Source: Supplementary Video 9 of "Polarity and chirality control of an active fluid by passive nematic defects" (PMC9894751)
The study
A cell-free system of purified proteins. Kinesin motors bound to a fluid supported lipid bilayer propel short, stabilised, Alexa 647-labelled microtubules (about 2 µm). A layer of short actin filaments (about 0.8 µm, Alexa 488 phalloidin), with methylcellulose as depletant, lies on the bilayer. The actin is passive: it has no motors of its own and forms a nematic, a layer with local filament alignment. The authors ask how this layer affects microtubule motion.

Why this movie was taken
It is the confined version of the assay, in microwells about 1.3 µm deep made in photoresist. TIRF microscopy, one frame every 5 s; printed clock in min:s, 00:00 to 32:00. Two wells are shown side by side: left, one with a scalloped outline; right, one with a smooth circular outline. The left panel is black in the last frame. The 20 µm scale bar is under the right panel; whether it applies to the left is not stated. Colours are not stated for this movie: red is probably actin, the small pale specks probably microtubules. The cyan outline marks the well edge; the photoresist autofluoresces and can hide filaments there.

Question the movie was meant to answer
How do microtubules move, over time and across the well, when the actin layer is confined?

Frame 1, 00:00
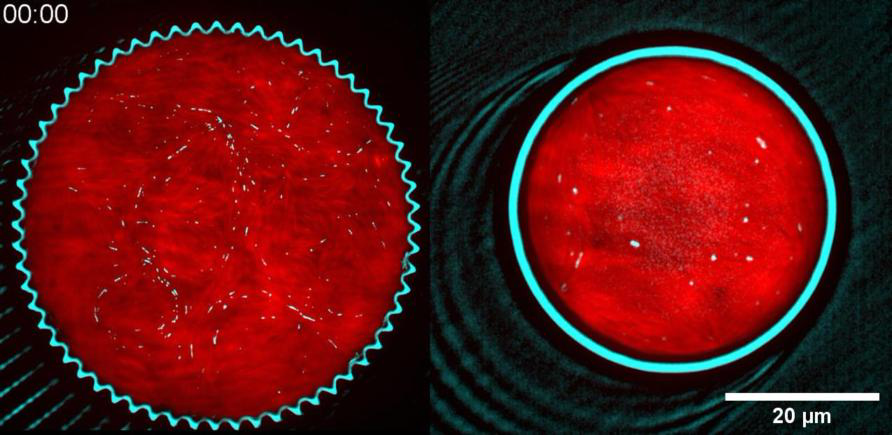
This is a minimal transport system in which kinesins anchored in a fluid bilayer walk toward microtubule plus ends and so push the microtubules along with their minus ends leading. Slippage of motors in the lipid is known to slow such gliding (discussed in PMC6610617). Methylcellulose presses both filament types onto the membrane, so microtubules must plough through a crowded sheet of short actin filaments that cannot move by themselves. A nematic lying parallel to a circular wall must carry a total topological charge of +1, often as two +1/2 defects (PMC4931596), so enclosure itself may set where microtubules turn.

Actin, the probable source of the broad signal, already fills both wells, with fine streaks that suggest local alignment. In the scalloped well, the microtubules are already organised: many sit end to end in curved files and loops, including a closed loop near the wall and a dense point, or hub, where several files meet. Existing actin alignment and its defects could have gathered them there; earlier passages or direct collisions could also have built the files. The smooth well holds fewer, scattered microtubules and shows no clear file at this instant. Direction and speed cannot be judged from one frame.

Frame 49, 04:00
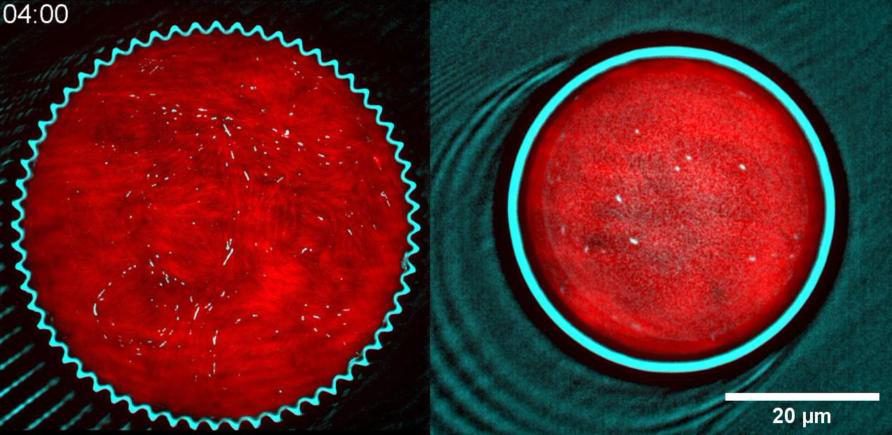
The microtubules circulate on set routes with set directions. In the scalloped well, nearly all those on the lower-left loop run clockwise. Those on the central file climb to the upper hub, then leave along the band on either side, as if funnelled. Paths fan together there as lines do at a +1/2 nematic defect, so an actin defect may sit at the hub. The large central loop loses its closed outline in single frames, but its limbs still carry passages, so gaps in traffic need not mean that a route is gone. Over these minutes, paths follow the local actin streaks better than chance, though imperfectly, which favours steering by aligned actin; microtubules could also have aligned it.

The smooth well's few microtubules share routes too. Several leave the right wall along an upper arc at about 0.15 µm/s, and others come down the left side and pass below the centre, together a counterclockwise circuit. Beside the left wall traffic runs both ways. One microtubule there, and another near the right wall, stay put while neighbours glide past, which suggests local trapping. The haze there brightens and fades together with the area outside the well, so it does not show microtubules accumulating.

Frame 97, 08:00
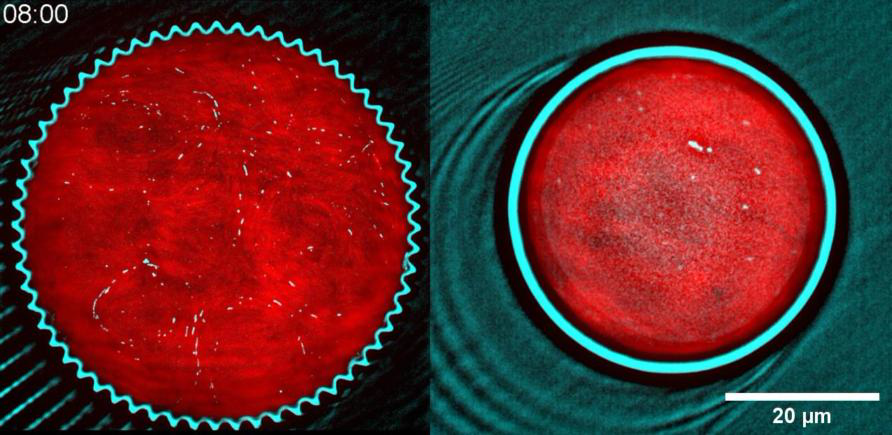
The smooth well's upper arc keeps carrying microtubules from the right wall counterclockwise toward the upper left. From 05:20 a bright one leaves the wall and curves along it at roughly 0.1 µm/s, with dimmer ones on nearly the same arc ahead of it and behind it. Such following with few filaments weakens direct collision as the explanation; aligned actin or the wall's curvature could guide them. The arc cuts well inside the well, so it does not simply hug the wall. The microtubule stalled near the right wall moves off toward the wall at about 05:00, and at about 07:40 another, arriving from below the centre, stops within about 0.5 µm of the same place. A repeated stop there points to a local trap, such as packed actin or a bilayer defect.

In the scalloped well, the loop still turns clockwise and the central file still climbs to the hub, fed from nearly parallel files near the bottom. The break between file and loop at 08:00 is therefore a gap in traffic rather than a lost route. Right of the centre, one microtubule creeps clockwise around a very tight ring, most of a turn from 05:30 to 08:00, as if caught where the actin swirls.

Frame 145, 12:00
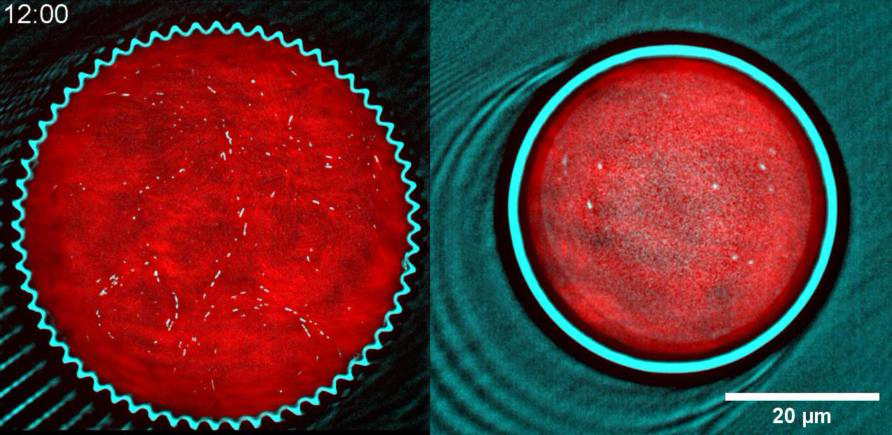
In the scalloped well, a large group of microtubules glides out of the parallel files near the bottom and up the central file, so the file lengthens downward as those files empty. The link missing at 08:00 thus refills because new filaments take the same path, which needs only a lasting guide. Actin alignment could be that guide without any trace left by earlier traffic. On the lower-left loop, microtubules are dense first on the outer arc, then over the top and down the inner limb, as expected from its clockwise flow. An arch beside it fills, with traffic in both directions. The microtubule in the tight ring right of centre keeps circling clockwise, at about 3 to 4 minutes per turn.

In the smooth well, the bright microtubule follows the upper arc to the upper-left wall by about 09:55. A similarly long one, dimmer beside the wall, comes down the left side from about 10:25, so it has probably turned the corner. A pair ahead of it, seen below centre from about 10:00, had come down from the same corner. Close to the wall at the upper right, however, several faint microtubules glide clockwise at about 0.05–0.1 µm/s, so the two directions coexist. Another microtubule creeps inward, then stays put from 10:00 to 12:00.

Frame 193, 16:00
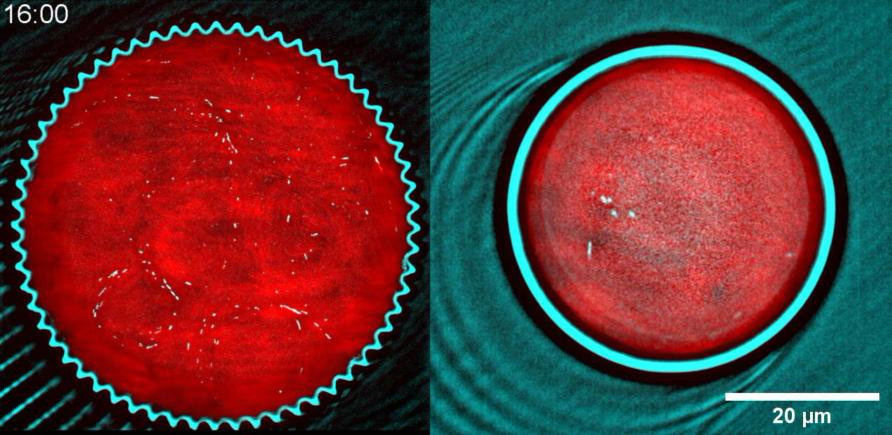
In the smooth well, transport becomes uneven, with some microtubules stalling while others keep gliding. Around 12:40 to 14:00, one runs counterclockwise from the left side and below the centre at about 0.15 µm/s, and several cross the upper arc at 0.11–0.17 µm/s. The long bright one follows down the left but halts by 14:00 and barely moves afterward; a faint one near the opposite wall also stays put. A microtubule near the centre sits still until 12:40, then creeps inward at about 0.05 µm/s, so a pause need not be permanent. Because neighbours differ, the cause is probably local: packed actin, a bilayer defect or few engaged motors. By 16:00 several microtubules lie close together left of centre, perhaps jammed or merely crossing paths.

In the scalloped well, the loop still runs clockwise, and the bottom arch is now crossed mainly from its far side toward the loop. The central file shrinks toward its upper part because the group that entered earlier has climbed to the hub and fewer follow from below. The file is thus a route with an uneven supply, and its thinning does not show that its guide has faded.

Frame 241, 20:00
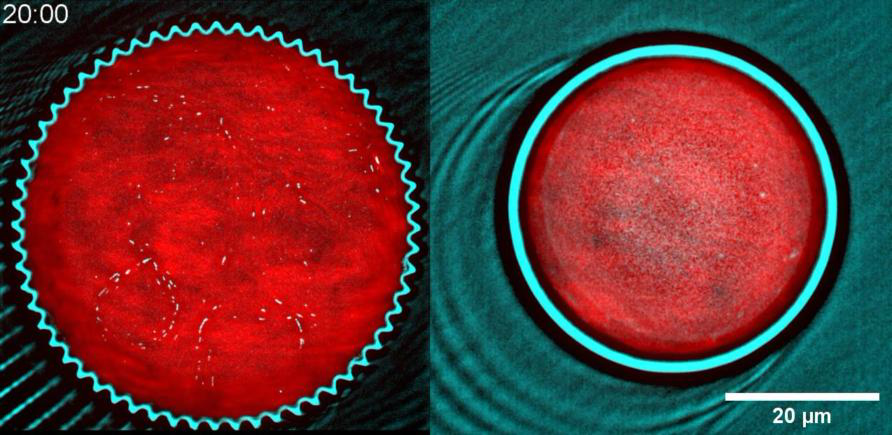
The lower-left loop in the scalloped well is evenly enough populated by 20:00 that microtubules trace most of a ring, still moving clockwise and taking roughly 10–20 minutes per turn. Steady one-way flow around the same closed path, long after its first members would have come round, suggests a lasting guide. Nearby, the bottom arch loses traffic across its crown while its two sides remain lined, and fewer microtubules climb the central file. Right of centre, a microtubule now turns counterclockwise on a small loop close to the tight clockwise ring, so direction is set locally rather than by one bias of the motors. Several microtubules also line up near the right wall.

In the smooth well, the cluster at 16:00 was crossing or following rather than jammed. It strings out and travels counterclockwise below the centre at roughly 0.13–0.16 µm/s, and two of its members reach the right wall by about 18:00. The other two slow below the centre; by about 19:05 one halts to the right of centre and stays there, now faint, while the other goes on toward the right wall. The long stalled microtubule on the left tilts around 18:40, then creeps off toward the lower left wall and dims. The losses from view thus follow movement toward the wall, where signal is weaker.

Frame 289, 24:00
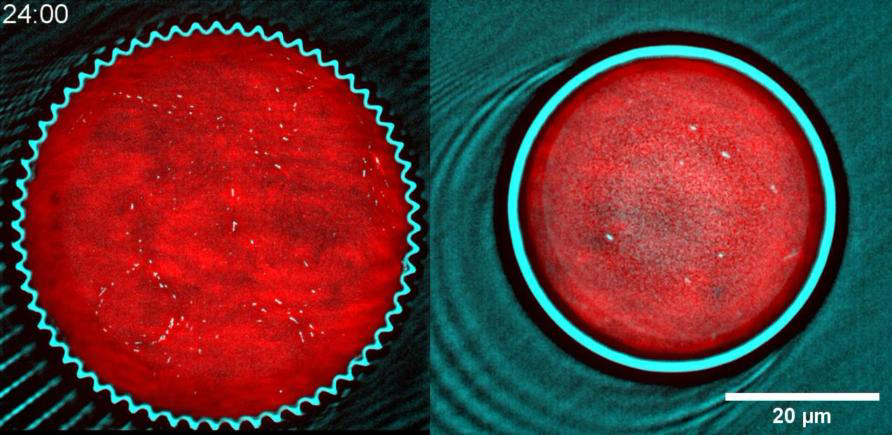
The smooth well gives its clearest case yet of following along a shared lane. From 22:00 one microtubule moves down the left side and across below the centre, slowing from about 0.13 to 0.06 µm/s before it is lost by about 24:00; a second trails several micrometres behind on nearly the same arc at about 0.07–0.1 µm/s. At that spacing direct contact cannot steer the follower, so lasting actin alignment or wall curvature is likelier. Several others leave the right side counterclockwise along the upper arc, while close to the upper right wall one glides clockwise until about 22:20 at roughly 0.05 µm/s. The inner circuit and the rim thus keep different rules. The member of the earlier cluster below right of centre stays where it stopped at about 19:05 and brightens again, so its dimness at 20:00 was not bleaching.

In the scalloped well, the bottom arch regains its crown by 21:20, then loses its left side. Microtubules crowd the loop's inner limb while its top and outer arc thin by 24:00, as a bunched group carried clockwise would leave gaps behind it. Fewer moving microtubules are detected than at the start, through bleaching, detachment or both, so routes look emptier without having moved.

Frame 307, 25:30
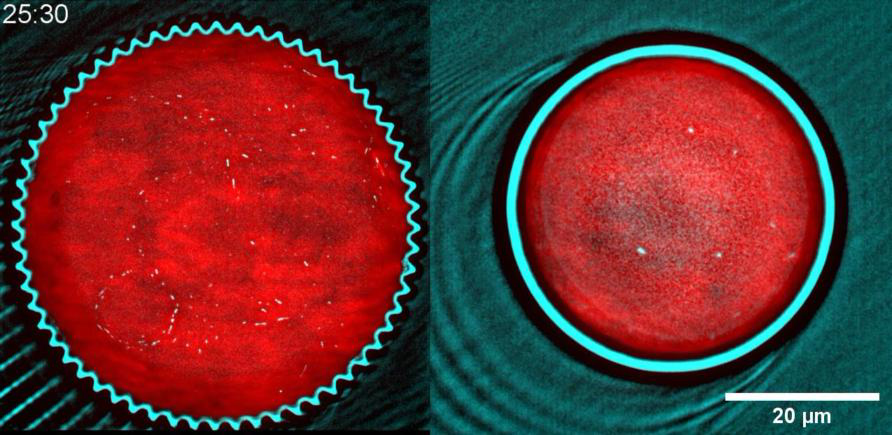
The smooth well's microtubules stop and go at different places and times. The follower below centre glides counterclockwise at about 0.09 µm/s until 24:45, then almost stops. It halts several micrometres short of where the microtubule ahead of it slowed, and also away from where the two cluster members slowed earlier, so one fixed obstacle does not explain these stalls. Scattered patches of compacted actin, or chance changes in the number of engaged motors, could. The microtubule below right of centre still has not moved since about 19:05. Traffic continues on the opposite side: one microtubule from near the right wall moves along the upper arc at up to roughly 0.2–0.3 µm/s, reaching by 25:30 a spot another occupied at 24:00. A general loss of motor activity therefore cannot explain the stalls.

In the scalloped well, microtubules again line the lower-left loop's outer arc and top while its inner limb stays packed, so the thinning at 24:00 was temporary, as expected when groups keep circulating clockwise. The nearby arch loses its right side and leaves a flatter file; with so few passages in this minute and a half, uneven traffic explains this as well as rerouting does.

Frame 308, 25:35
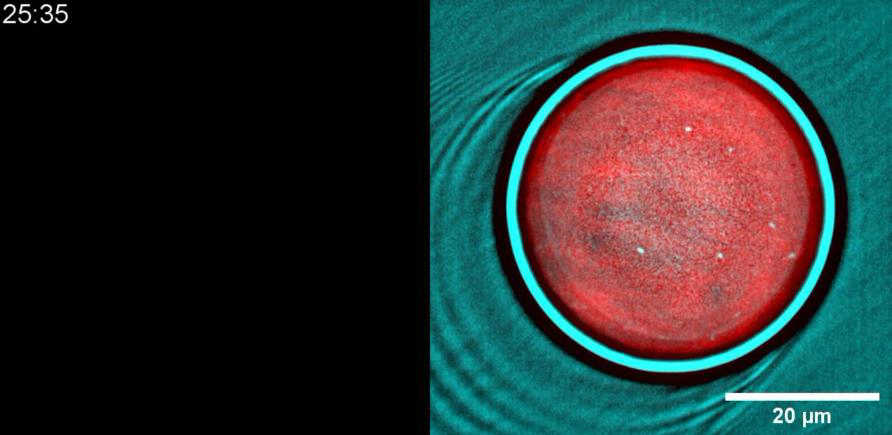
In the smooth well, transport stays uneven over these five seconds. The two microtubules on the upper arc, one following the other, each shift roughly half a micrometre counterclockwise, or about 0.1 µm/s. The slowed follower below centre and the long-stalled microtubule to its right stay within the measurement error, as do the two near the right wall. Motors are therefore still working on the upper side, which again points to a local cause for the stalls, probably dense actin or poor motor engagement. One short step cannot separate a pause from slow creeping, though.

The scalloped well's recording ends here, so its blank panel does not mean the microtubules detached or the actin dispersed. At its last view, at 25:30, microtubules still lined the lower-left loop's inner limb and outer arc. That route was thus in use, with gaps and refilling, for at least 25 minutes; its full lifetime is unknown.

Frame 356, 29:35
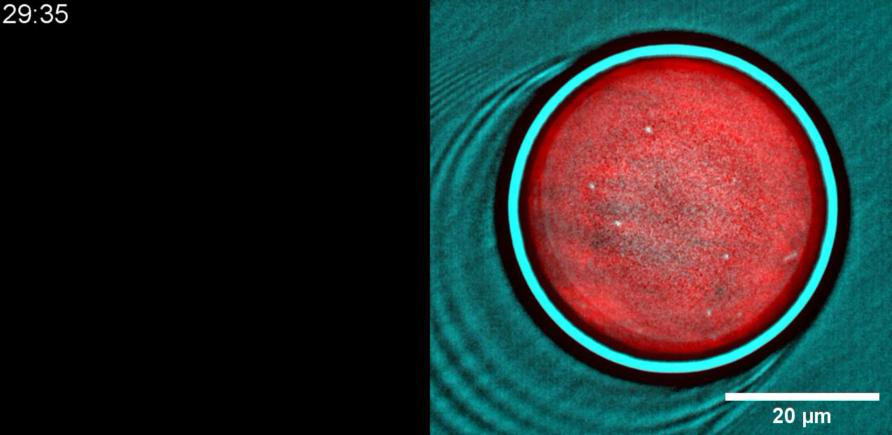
In the smooth well, the kinesins drive microtubules in a stop-and-go manner, so some stalls end. The follower below centre restarts at about 0.06 µm/s, barely advances from 26:55 to 28:15, then heads toward the lower right wall at about 0.08 µm/s. Its stops fall at different points along the lane, so it meets several delays rather than one barrier; passage may part the actin, or more motors may engage. The long-stalled microtubule nearby and one by the right wall barely move, which still favours local causes.

The other microtubule near the right wall moves inward along the inner side of the upper arc, counterclockwise and cutting across above centre. It also slows at 26:55–28:15, but one on the left advances early in that window, so a well-wide pause is unlikely. It then reaches about 0.14 µm/s. This chord shows again that the wall does not dictate the route, although the arc starts and ends near it.

On the left, one microtubule drifts down and inward with a long pause. A second descends behind it, by 29:35 nearing the spot the first held at 26:55. Both follow the path that others took below the centre earlier, which fits a shared lane, though the actin shows no visible track.

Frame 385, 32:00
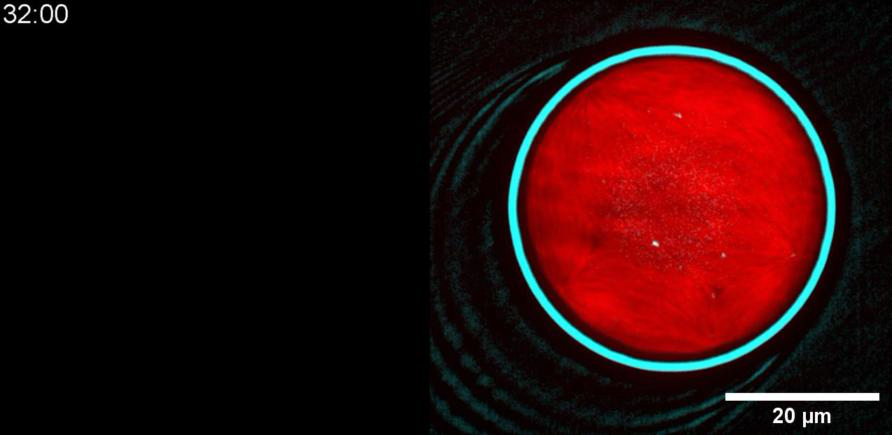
Kinesins are still driving microtubules when the movie ends, and they still use the circuit seen at the start. The left-hand leader speeds up to roughly 0.1–0.15 µm/s as it curves below centre toward the lower right. Its follower repeats the path, 5–8 µm and more than a minute behind, too far for contact steering; aligned actin or confinement remains likelier. The leader shows no slowing below centre, where others paused, so the stalls depend on more than place alone. Another microtubule travels counterclockwise along the upper arc at roughly 0.1 µm/s. After half an hour the same two arcs thus carry the same direction of flow, although each microtubule takes only minutes to cross one, which points to a guide that outlasts individual passages.

Two others, below right of centre and at the right wall, stay put, the first since about 19:05, again favouring local trapping.

At 32:00 the haze drops inside and outside the well, an imaging change that exposes fine, curving actin streaks. The actin sheet remains continuous with local alignment, and no lane-shaped gap is evident. Guidance is therefore more likely to come from filament orientation than from cleared tracks.

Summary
Kinesins anchored in a fluid bilayer push short microtubules through a passive, crowded layer of short actin filaments, which probably steers them. In the scalloped well, microtubules run on a network of curved routes already present at 00:00, and much of it is still in use when that recording ends at 25:30. The lower-left loop turns clockwise throughout, at roughly 10–20 minutes per turn. The central file climbs to an upper hub, from which microtubules leave along the band on either side. Routes thin and refill as groups pass, and fewer moving microtubules are detected with time.

In the smooth well, far fewer microtubules are visible. From the start to 32:00 they circulate counterclockwise on two inner arcs, typically at 0.05–0.2 µm/s: right wall to upper left, then down the left side and below the centre. Close to the wall, traffic runs both ways. Some stall, one from about 19:05 to the end, while neighbours keep gliding. Actin remains a continuous, locally aligned sheet without visible lane-shaped gaps.

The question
Confined microtubules are funnelled onto a few lasting, mostly one-way curved routes that close into loops or turn sharply at hubs and near the wall. Speed varies by place and time, with pauses and stalls. Followers several micrometres behind (22:00–24:00, near 32:00) and reuse over half an hour favour a lasting guide over contact. In the scalloped well, paths match local actin orientation better than chance, and early actin orientation fits late paths about as well as late orientation does. Paths around the hub turn as lines do at a +1/2 defect, and the loop encloses a total of +1; the same +1 is required of a nematic parallel to a circular wall (PMC4931596). In the authors' unconfined movies, microtubules without actin form no pattern, and routes like these appear once the nematic forms. Actin defects, placed partly by the wall, are therefore the likeliest guide, but defects are hard to see directly here. The effects of wall shape cannot be separated: the wells differ in microtubule number and perhaps in magnification.

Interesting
1. Loops are chiral, but the sense differs: the scalloped well's loop is clockwise, the smooth well's inner circuit is counterclockwise, and two small loops right of the scalloped well's centre turn opposite ways. The local defect arrangement, rather than a motor bias, probably sets the sense. Confidence is high for the directions, moderate for the cause. Score direction against defect position in many wells.

2. Routes refill after emptying: the central file thins by 08:00 and fills again by 12:00 as a group climbs from the bottom files. A fixed actin pattern explains this without a trace left by traffic, but passing microtubules may also reinforce alignment. Confidence is high for persistence, low for feedback. Map actin orientation by polarised fluorescence before adding ATP, then after long traffic.

3. Some microtubules stay trapped while others pass, and two stop in turn at nearly the same place near the smooth well's right wall (until about 05:00; from about 07:40). Dense actin, bilayer defects or too few engaged motors could hold them. Confidence is high for stalling, low for cause. Image labelled kinesin and lipid, measure lipid recovery after bleaching, and sever actin locally.

